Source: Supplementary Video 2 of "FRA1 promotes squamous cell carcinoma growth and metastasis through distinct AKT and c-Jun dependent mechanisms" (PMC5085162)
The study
The authors silence FRA1, or express an active mutant form of it, in human head and neck and skin squamous carcinoma cell lines, and test growth, adhesion, migration and tumour formation in mice.

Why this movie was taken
It is part of a scratch-wound assay. FaDu cells carrying a lentiviral shRNA against FRA1 (shFRA1) were grown to near confluence, serum-starved for 24 h to arrest growth, scratched with a pipette tip and imaged live. A companion movie shows cells with a non-silencing shRNA (shCon). Single panel, greyscale transmitted light, no fluorescent marker. The text gives imaging from 10 to 24 h after wounding at 5 min intervals; the 201 frames do not match this exactly, so real times are uncertain. No clock or scale bar.

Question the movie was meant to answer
How do cells at the edge of a scratch behave over time when FRA1 is silenced, compared with control cells?

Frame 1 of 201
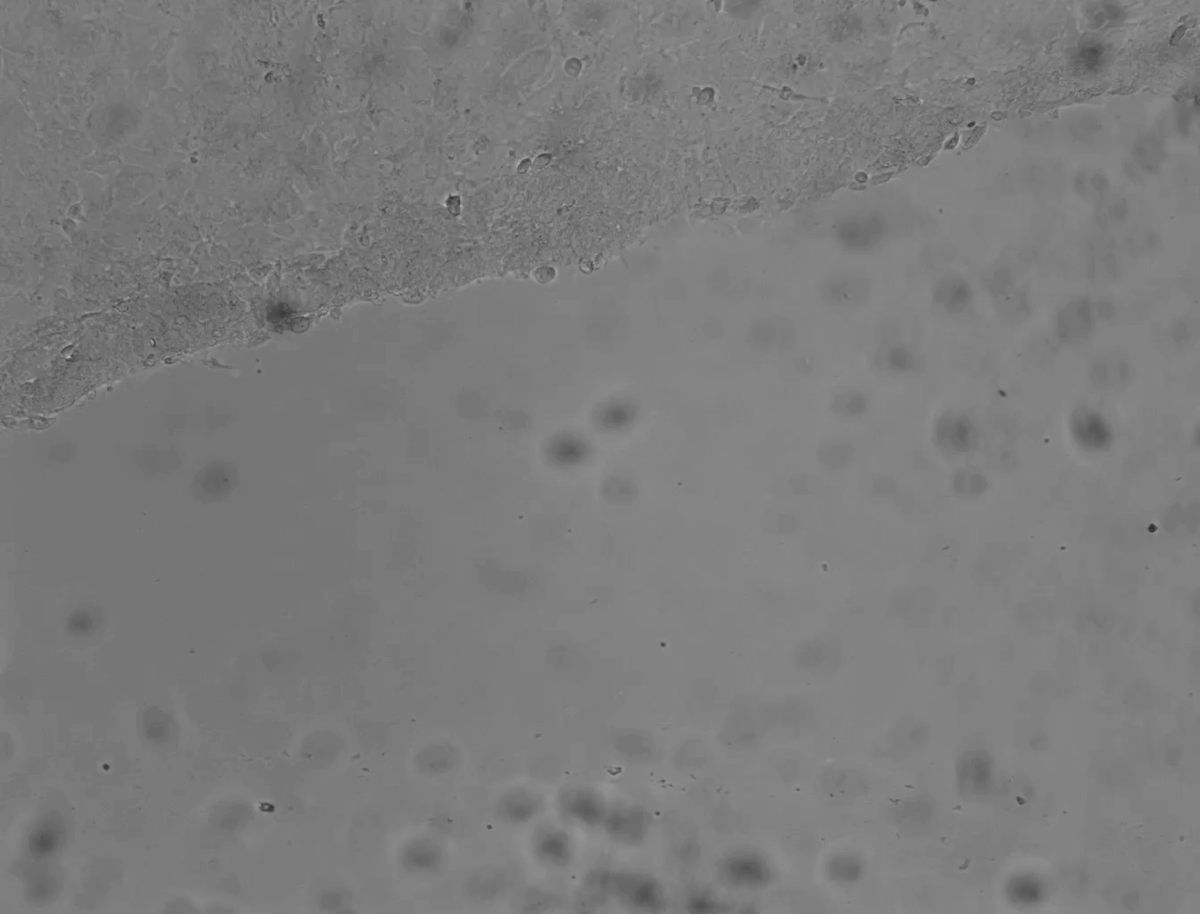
FaDu cells, a human pharyngeal squamous carcinoma line, grow as an epithelial sheet, held to each other by cadherin junctions and to the dish by integrins. A scratch frees one side of the sheet from its neighbours. In other epithelia, edge cells then polarise, extend actin-driven lamellipodia onto the bare surface and pull followers along through their junctions. FRA1, a Fos-family protein, pairs with Jun proteins to form AP-1, which in many carcinomas drives genes for motility, adhesion and matrix remodelling. The experiment asks how the margin behaves when FRA1 is silenced; serum starvation is meant to limit proliferation, so that advance would mostly reflect spreading and migration if the arrest holds. This may instead be the control, so I won't assign behaviour to FRA1 loss from this movie alone.

For now the sheet is cohesive and the wound is open. Its margin is nearly continuous, with small, tightly packed cells behind it and flatter cells farther back; the packing may reflect recoil or pushing by the tip. Several edge cells are rounded or lie along the margin, and only an occasional thin protrusion reaches out, so no broad leading lamella is evident. The blurred bodies over the gap are probably detached cells or debris outside the focal plane, not migrants.

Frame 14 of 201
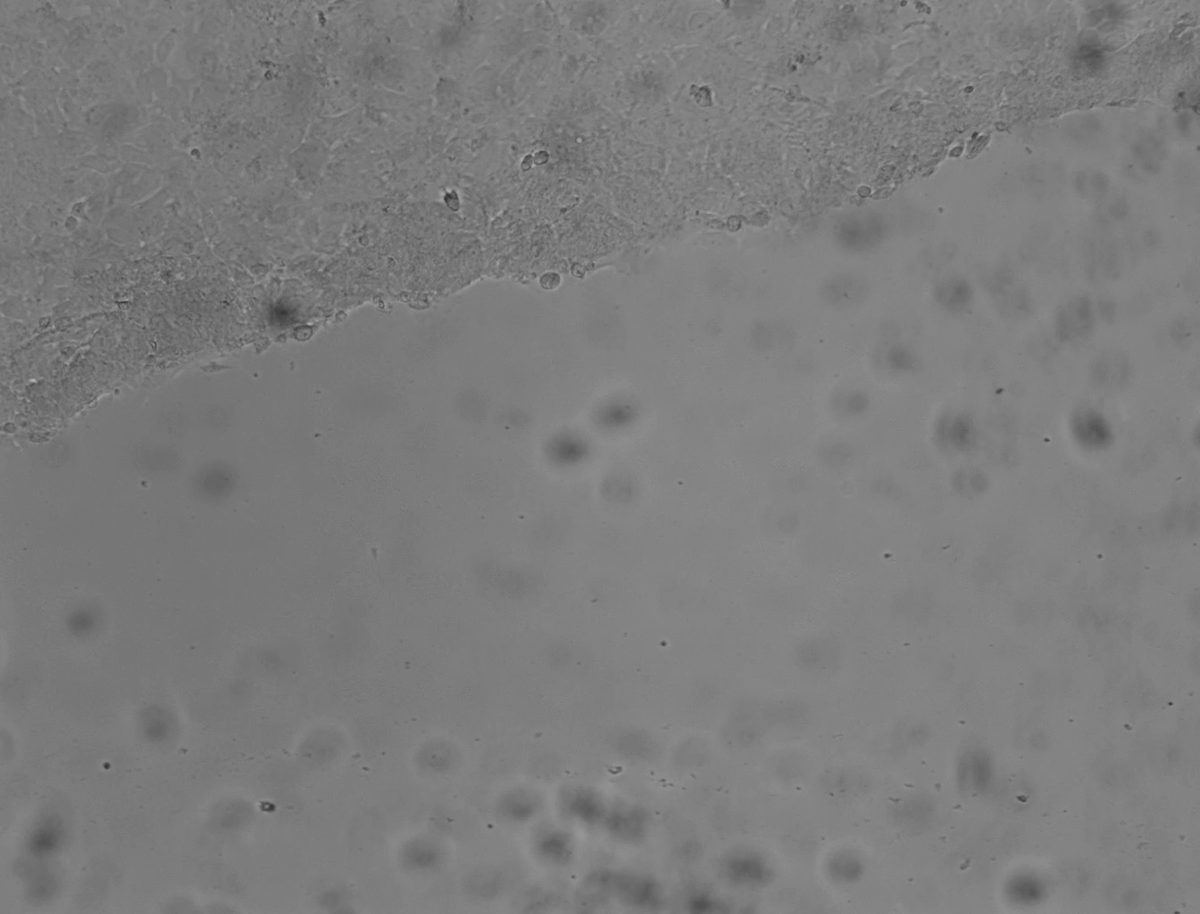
The sheet has begun to move into the wound, slowly and as one piece. The margin has crept forward by about half the diameter of a rounded cell on average, while specks on the bare surface stayed put, so this is real advance rather than stage drift. Rounded cells along the edge travel with it, and no cell breaks away, which suggests that junctions still hold. Between some of them, faint, thin veils now reach ahead of the thicker cell bodies, probably lamellipodia built by Arp2/3-driven actin growth and anchored by new integrin adhesions.

The sheet's texture moves only in the packed marginal band: motion falls off steeply inward and is nil beyond about four rounded-cell diameters from the edge. Early advance therefore comes from this band spreading and relaxing, not from the whole sheet translating.

Well behind the margin, one rounded cell divides between frames 2 and 3. Its two equal daughters soon lose their dark outline and flatten back into the sheet, so 24 h of serum starvation has not arrested every cell.

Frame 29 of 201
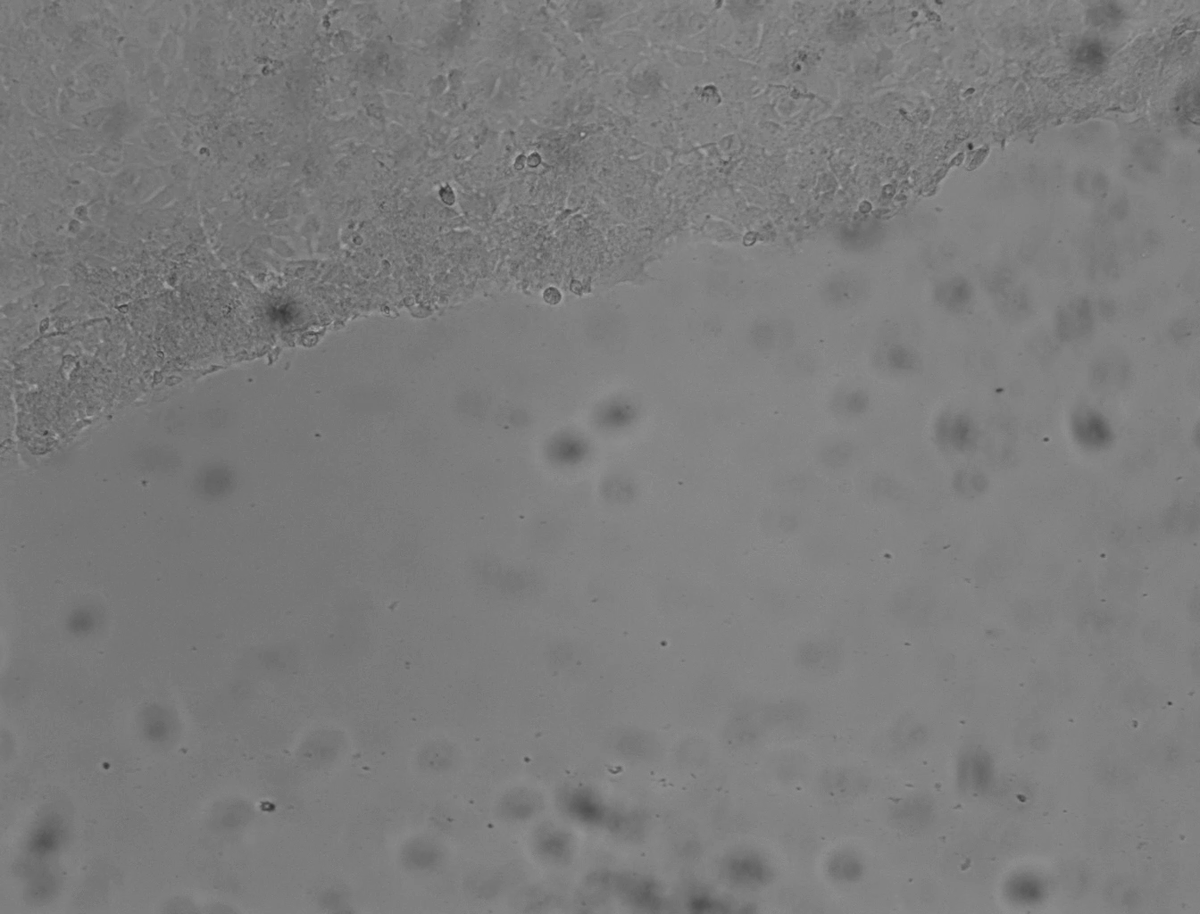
The sheet keeps advancing as one body, but the margin is becoming uneven as some edge cells commit to crawling. Near the middle of the edge, beside a large rounded cell, a thin lamella has grown out steadily and ended in a pointed corner, with the margin curving inward next to it. That shape suggests actin-driven protrusion pulling against a few firm integrin adhesions while the edge between them is held under tension, perhaps by actomyosin. Toward the far end of the wound, small spikes and a similar concave stretch appear. The large rounded cell moves forward less than this lamella, so it is probably carried rather than leading.

Rounded cells well behind the margin still show no consistent forward movement, which supports spreading of the marginal band, though they remain uncertain tracers. No cell detaches, so junctions evidently still couple these emerging leaders to their neighbours. Whether this pace is reduced by FRA1 loss can't be judged without the companion movie.

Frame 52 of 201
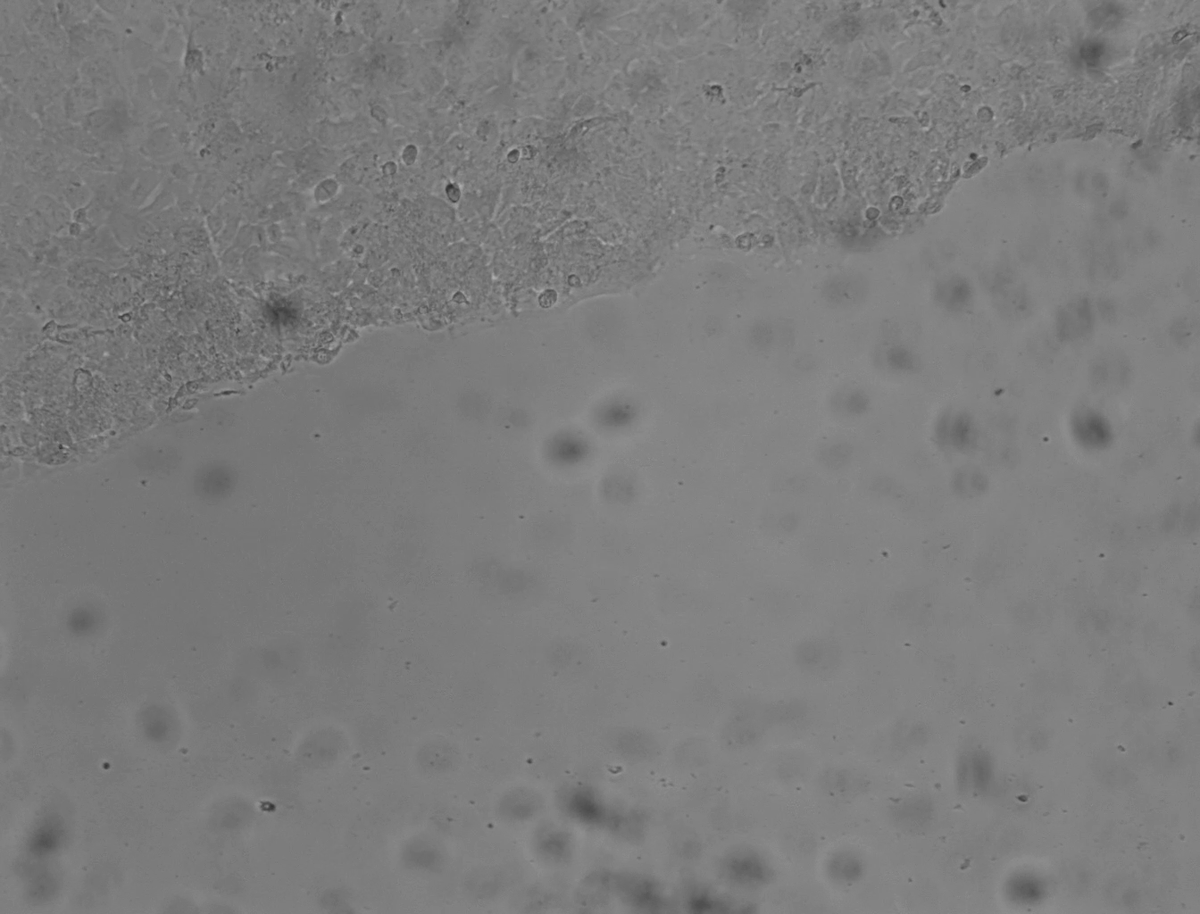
The sheet keeps advancing as one body, and the local leaders are being folded back into a shared front. Near the middle of the edge, the pointed lamella has lost its corner and joined a broader, thin lamella that now reaches past the large rounded cell. That cell barely moved, so the sheet spread around it, which supports my view that it was not leading. Smooth, concave stretches now lie on either side of the middle and toward the far end, probably where actomyosin tension along joined edge cells evens out the front while protrusion continues. A spindle-shaped cell lies along the margin and moves forward with it.

Advance is again about one cell diameter or less, while the sheet farther back stays put, so spreading of the marginal band still fits.

The cell cycle goes on behind the edge despite starvation. One cell far back rounds up, shows a dark bar across its middle, probably the metaphase plate, and splits into two equal daughters between frames 44 and 45; they are nearly flat again by frame 52. Other cells have newly rounded up, and at least one, nearer the near end, now shows the same bar, so it is probably in metaphase.

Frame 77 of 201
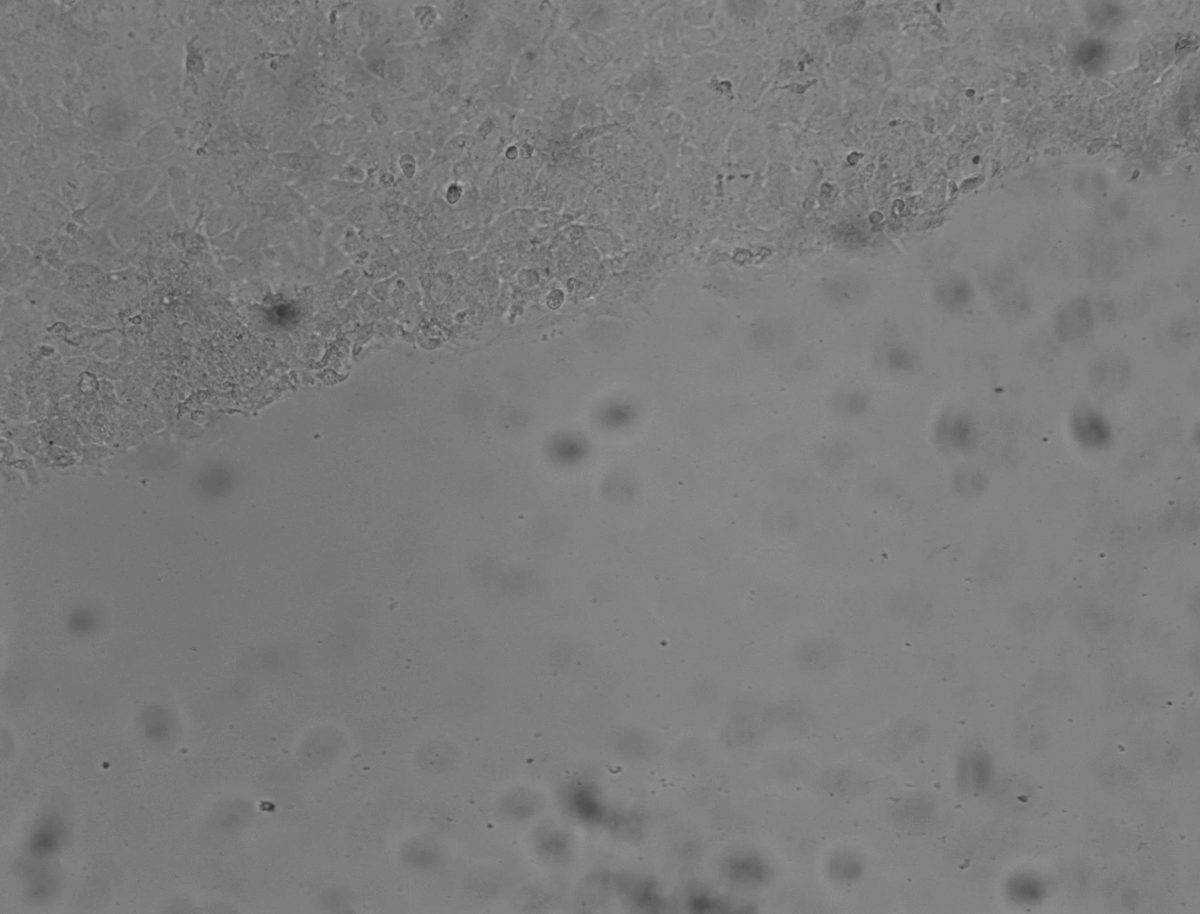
Three cells complete mitosis during this interval, despite serum starvation. Two of the cells that had rounded up behind the margin split around frames 54 to 56, and another, far back near the near end, splits around frame 63. Each gives two adjoining daughters that flatten into the sheet within about ten frames, which fits cytokinesis followed by rebuilding of adhesions. Another cell, behind the far part of the front, shrinks instead into a small, dark body with a bleb beside it by frame 60 and never yields daughters, so it is probably dying.

The margin still advances slowly and stays joined. The middle lamella is now a broad, very thin veil well ahead of the thick cell bodies, while the large rounded cell has hardly moved, so protrusion is outpacing cell-body movement there. The spindle-shaped cell along the edge is no longer distinct, probably taken into the front. The concave bay toward the far end has become shallower as its edge moves out, perhaps by renewed protrusion combined with tension along the joined margin. The sheet deep behind the edge is still static, but the moving band has deepened to several cell diameters, as more rows are drawn forward.

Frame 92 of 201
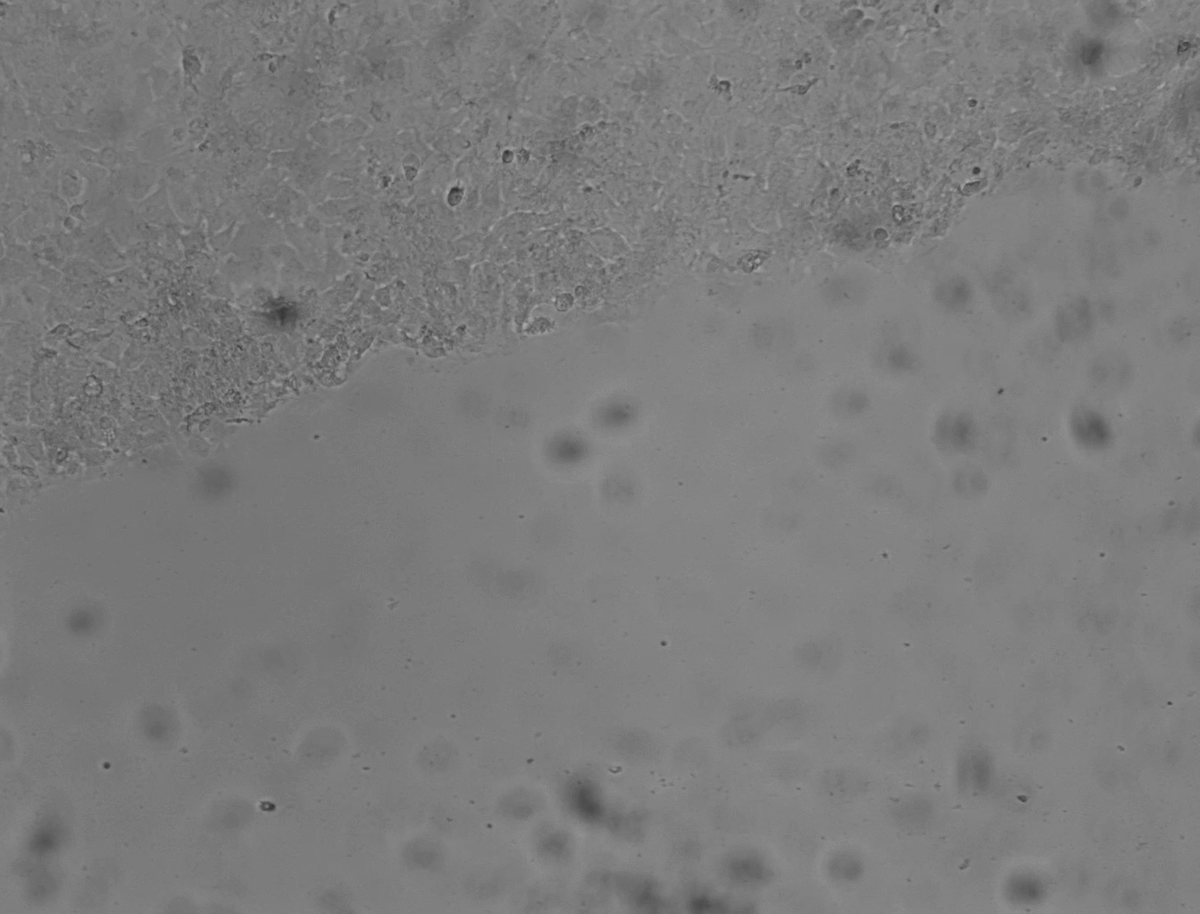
An edge cell near the middle of the front contracts instead of extending. Beside the large rounded cell, a thin, spread cell lying along the margin, with a row of dark dots along its outer edge, pulls in lengthwise from about frame 84 and becomes a short, thick body with a ruffled rim by frame 90. It shortens where it lies and no thick body arrives from behind, so contraction or loss of adhesion of this spread cell fits better than a cell body catching up with its lamella. The outer limit of the veil hardly advances there meanwhile.

Two more cells divide: one far back around frame 80, and one only a few cell diameters behind the front, near the large rounded cell, between frames 81 and 82. Mitosis is therefore not confined to the resting part of the sheet.

Elsewhere, the margin creeps out by a fraction of a cell at the near end, and the concave bay toward the far end fills slightly. Spikes beside the far cluster of rounded cells have disappeared, while those cells rearrange without leaving. The sheet well behind the edge stays almost put, so advance still looks concentrated near the margin. No cell breaks away.

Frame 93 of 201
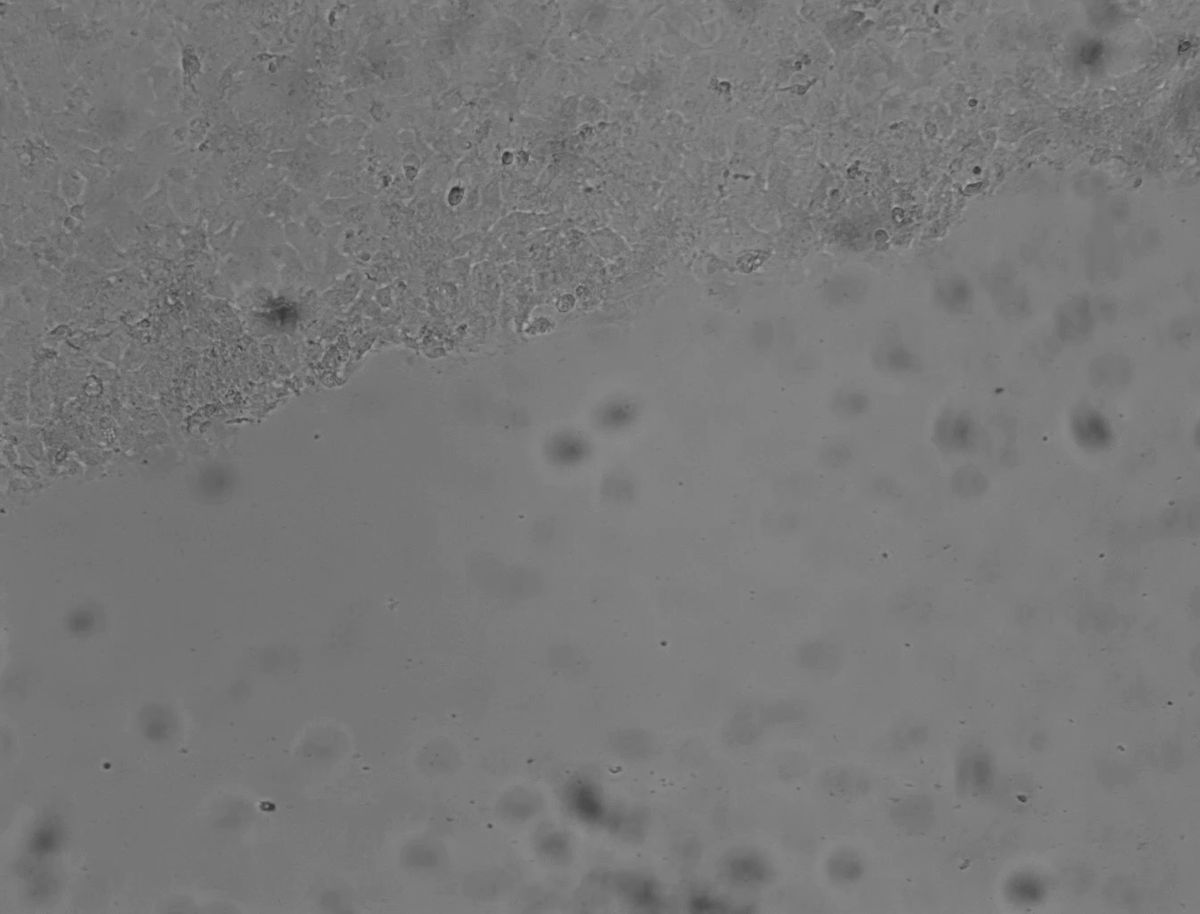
The sheet does not visibly change over this single frame step, nominally about 5 minutes. The margin keeps its outline, including the thin veil near the middle and the concave bays, and no cell divides, detaches or breaks into the gap. Small differences in texture along the edge are no larger than frame-to-frame flicker, and the whole field dims slightly, so I wouldn't read them as protrusion or retraction.

This fits a front whose net advance builds up over many frames. In other epithelia, lamellipodia can extend and withdraw within minutes, with little net gain until new adhesions hold and the cell body follows. Any such cycling here is too small to resolve. The edge cell that had drawn itself into a compact body beside the large rounded cell keeps that shape, so its contraction has not reversed.

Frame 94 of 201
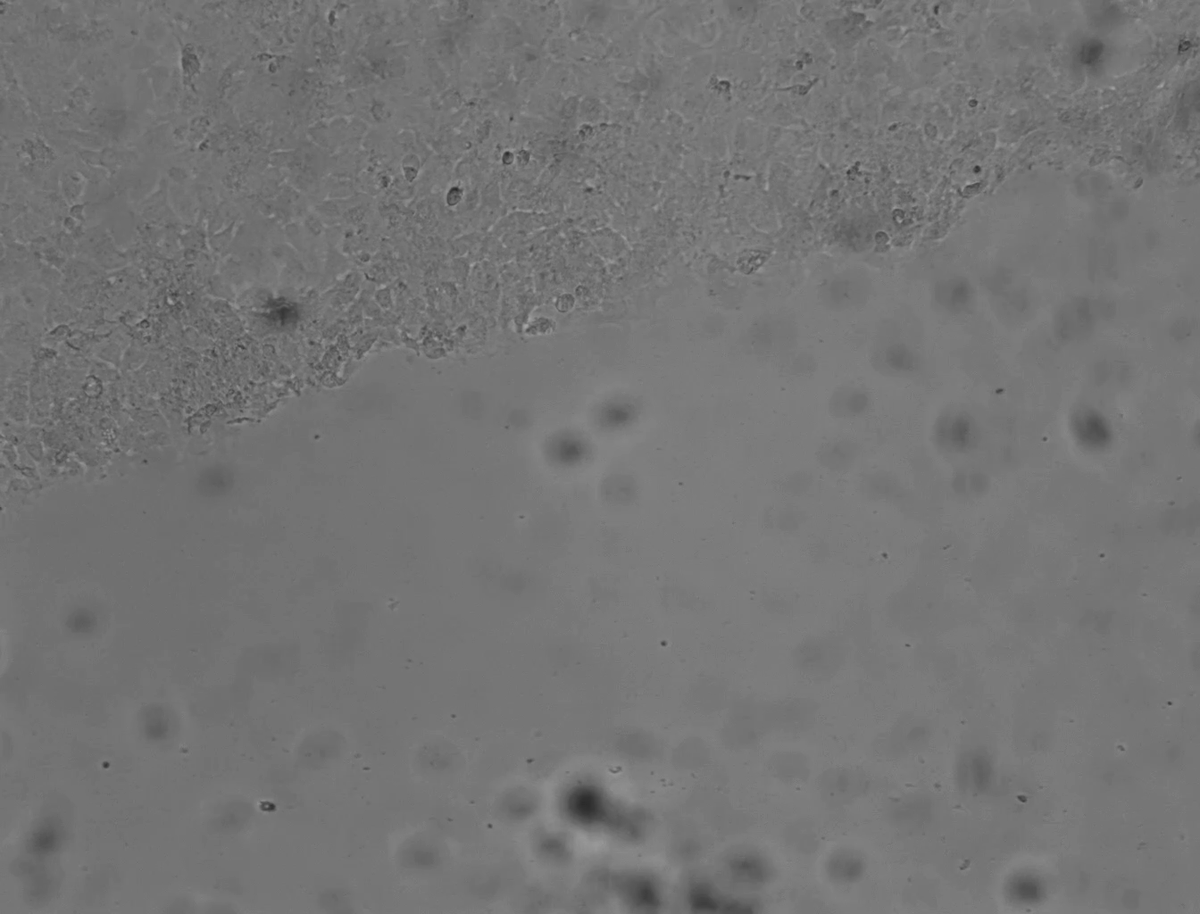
The sheet again shows no visible advance over one frame step, nominally about 5 minutes. The thin veil near the middle, the compact edge cell beside the large rounded cell and the concave bays keep their outlines, and no cell divides or leaves the margin. At the pace so far, one step should add only a few hundredths of a cell diameter, so this stillness is expected and says nothing about what limits the front.

The clearest change is out in the wound, away from the sheet: one out-of-focus body becomes darker and rounder, while sharp specks on the bare surface beside it stay put. The whole field dims in the same frame and other blurred bodies gain contrast, so a disturbance in the light path or focus is the likeliest cause, perhaps with something loose shifting above the dish. It isn't a cell crawling into the wound, and it tells nothing about the sheet.

